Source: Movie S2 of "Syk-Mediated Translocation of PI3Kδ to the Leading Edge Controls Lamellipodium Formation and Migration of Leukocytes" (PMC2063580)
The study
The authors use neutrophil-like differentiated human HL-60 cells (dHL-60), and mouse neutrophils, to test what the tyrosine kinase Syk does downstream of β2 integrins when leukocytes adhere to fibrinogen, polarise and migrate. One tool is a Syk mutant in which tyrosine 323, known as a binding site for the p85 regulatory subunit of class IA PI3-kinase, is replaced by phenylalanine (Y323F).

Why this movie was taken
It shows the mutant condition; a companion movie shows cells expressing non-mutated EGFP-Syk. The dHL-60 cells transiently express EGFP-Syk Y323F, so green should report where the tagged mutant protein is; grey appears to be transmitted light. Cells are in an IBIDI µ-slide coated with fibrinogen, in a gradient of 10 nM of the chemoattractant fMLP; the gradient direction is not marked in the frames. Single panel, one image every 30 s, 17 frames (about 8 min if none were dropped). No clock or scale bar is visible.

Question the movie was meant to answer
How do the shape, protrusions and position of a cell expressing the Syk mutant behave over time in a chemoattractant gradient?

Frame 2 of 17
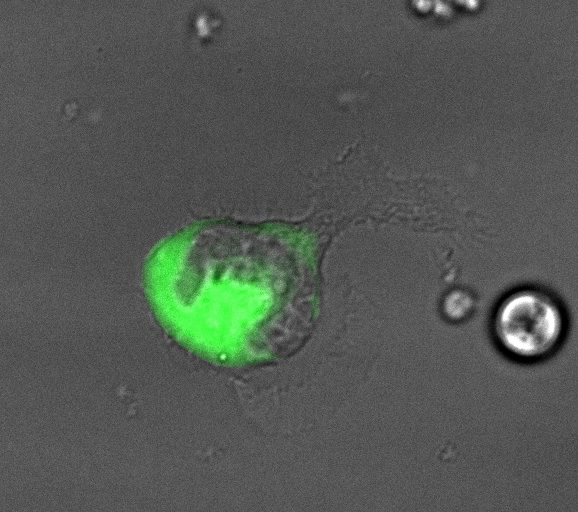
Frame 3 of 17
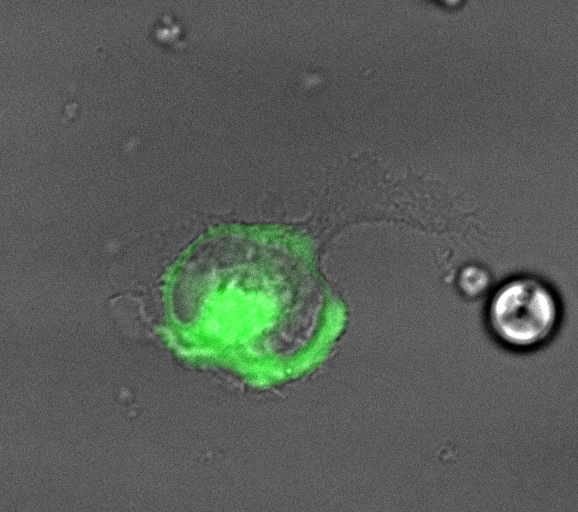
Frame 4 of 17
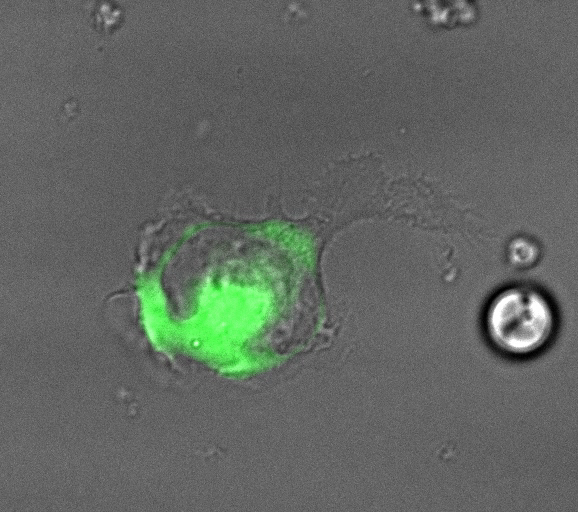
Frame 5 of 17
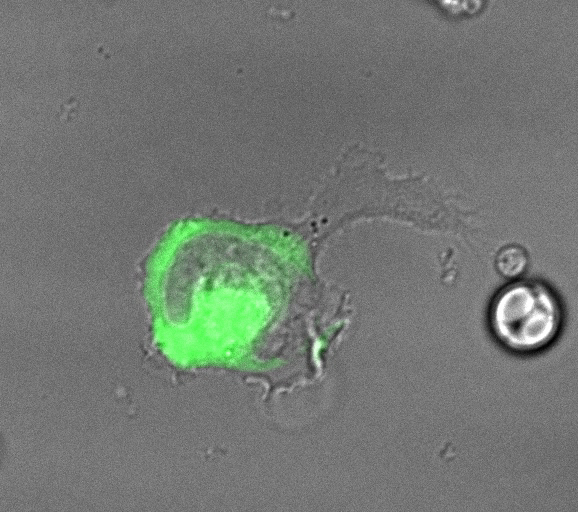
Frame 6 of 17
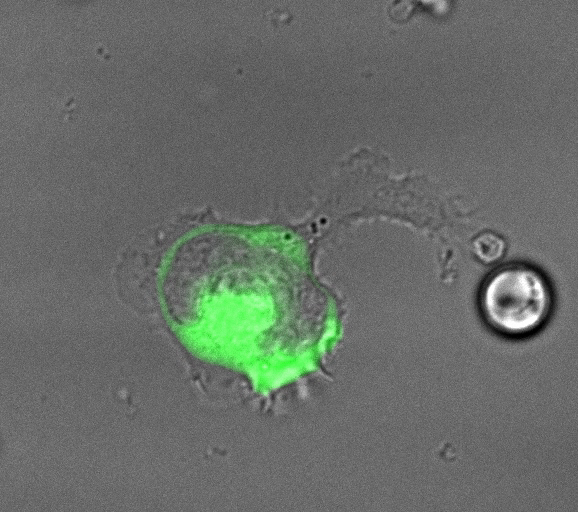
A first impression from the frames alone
Each flank repeats a fixed sequence in which a thin sheet predicts where cytoplasm goes next. Seen: each flank runs in the same order: thin sheet, crumpling or upright fold, EGFP-filled band, drained rim, new sheet. A sheet or fold on one flank is followed by filling of that flank one or two frames later: lower-right sheet in 2, filled in 3; left sheet in 3, filled in 4-5; lower-right sheet in 5, filled in 6; left sheet or fold in 6-7, filled in 8; lower-right fold in 8, filled in 9-10; left sheet in 10, filled in 11-12; lower-right sheet in 12, filled in 13-14; left folds in 14, filled in 15; lower-right sheet in 15, filled in 16-17. The notes stress that sheets spread where cytoplasm drains, but the forward prediction is at least as informative. Inference: the sheet may soften the cortex or lower its tension so that contraction on the other side pushes cytoplasm into it. The arriving thick cytoplasm may then end the protrusion and restart the loop. This would be a mechanical oscillator with front formation intact and front maintenance missing. Fast switching may be undersampled at 30 s.

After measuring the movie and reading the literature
Thin sheets precede cytoplasm on alternating sides
In one tethered neutrophil-like cell carrying a mutant Syk protein, a thin sheet or fold on one side was followed half a minute later by cytoplasm filling that side in 14 to 15 of 16 frame pairs, but a steady two-sided rhythm predicts the filling almost as well.

The claim needs three tests that these movies cannot supply: faster imaging, more mutant cells, and a readout of contraction or tension. A fourth, whether sheets say more than a steady clock, was run and came out mostly against: a clock fitted to this cell predicts filling with leave-one-out R2 0.80-0.83, and the sheet adds only 0.03-0.09.

What is seen is nevertheless clear. A crawling white blood cell pushes out a thin sheet and then moves thick cytoplasm into that region. The cell in Movie S2 does this on two sides in turn. It stays pinned by a flat tail while EGFP-filled cytoplasm swings between a left and a lower-right flank. Unwrapped around its centre, the flanks fill in alternation (r = -0.84) with an apparent cycle near 3.4 frames. The flank with the larger sheet or fold is the fuller one a frame later in 14-15 of 16 transitions, depending on the measure, and all 9 sheet onsets are followed by filling within two frames. Looking backward is weaker: by a measure free of the green channel, 7 of 9 filling onsets have an above-median sheet one frame before. The one-frame lead holds without using green (r = 0.81-0.94) and improves on past filling.

So the sheet tells the observer which phase the cell is in. Whether it steers the cytoplasm is not shown. Sampling every 30 s also permits a true cycle near 42 s, in which the order would reverse.

The local rule is probably not special to the mutant. In the control cell, new front area lay in a previous sheet more often than distance alone predicts in 7 of 8 transitions, though sometimes barely, and less often in one. Alternation is absent there, but that cell is also not tethered, and this is one cell against one. A different mutant cell in Fig 1E shows no clear alternation in five stills.

The paper reports multiple, unstable lamellipodia. I looked at every figure and found no rhythm, order or lag. The nearest opened work describes out-of-phase competing lamellipodia in melanoma cells. What remains new is a measured sheet-to-cytoplasm lead in one tethered neutrophil-like cell. Softening, pushing from the opposite side and stopping by arriving cytoplasm are untested ideas.

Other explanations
1) One oscillator sets both sheet and filling with a fixed offset; the sheet does not steer cytoplasm. FOR: clock alone R2 0.80-0.83, gain from sheet 0.03-0.09; 84-88% of variance near one frequency. AGAINST: sheet adds to past filling and was late in the one long left cycle, 8 to 12, but one slipped cycle is n = 1. About 60%; overlaps the best explanation.

2) Stroboscopic aliasing: a true cycle near 42 s would reverse the order, with sheets left behind as cytoplasm drains. Cannot be excluded at 30 s; it needs about twofold faster edges. About 15%.

3) Tethering and geometry, not the mutation, produce two alternating flanks. FOR: the tail anchor stays put throughout; the control cell is untethered and keeps one front. Untested; about 40%, compatible with the best explanation.

4) Mechanical oscillator (sheet softens cortex, contraction opposite fills it, filling stops it). FOR: left sheet co-occurs with right filling and the reverse, r = 0.49 and 0.54. AGAINST: no mechanical quantity measured. About 10-15%.

5) Segmentation or channel-timing artefact. AGAINST: green-free measures keep the lead; contours coincide. Under 5%.

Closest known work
NEAREST: PMC5436877 (opened, keyword passages): melanoma cells with two competing lamellipodia oscillating out of phase, and Rac/Rho plus matrix-feedback models. Same: antiphase fronts. Differs: cell type, post arrays, PI3K hot spots. Left as new: a measured one-frame lead of sheet over EGFP-filled cytoplasm in 1 tethered dHL-60 Y323F cell.

PMC2063580 (source, opened): multiple unstable lamellipodia; no order or lag found.

PMC10150694 (opened, keyword passages): competing HL-60 fronts coordinated largely by long-distance mechanical interaction; obstacle-split, no repeated alternation seen there.

PMC10553818 (opened, keyword passages): local negative feedback of Rac at HL-60 fronts; Cdc42-null fronts oscillate in width and split. No filling measured in those passages.

PMC3914813 (opened, keyword passages): model of repeated lamellipodium protrusion and retraction at one edge.

PMC4900667 (opened, keywords had no match; abstract only): membrane tension limits secondary fronts in neutrophils.

PMC13279283 (abstract only): Rac protrusion activates Rho at the opposite side and the reverse.

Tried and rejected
Texture-threshold outlines of whole sheets missed faint sheets and cut the right flank; replaced by polar edge detection. The rim-subtracted measure is anticorrelated with green at zero lag by construction; green-free measures were added. Permutation p = 0.0002 is set aside because the series are periodic. My first Movie S1 comparison had no distance control; the matched version is weaker. My first claim that the sheet says more than the rhythm is narrowed: it beats past filling but hardly beats a fitted clock. Rejected: a simple flip each frame (56%). Not rejected: common clock, aliasing, tethering. S1 test used frames 1-9 because view and scale change at frame 10. Cannot be run: lag at 1-3 s, more mutant cells, tension or myosin readout.

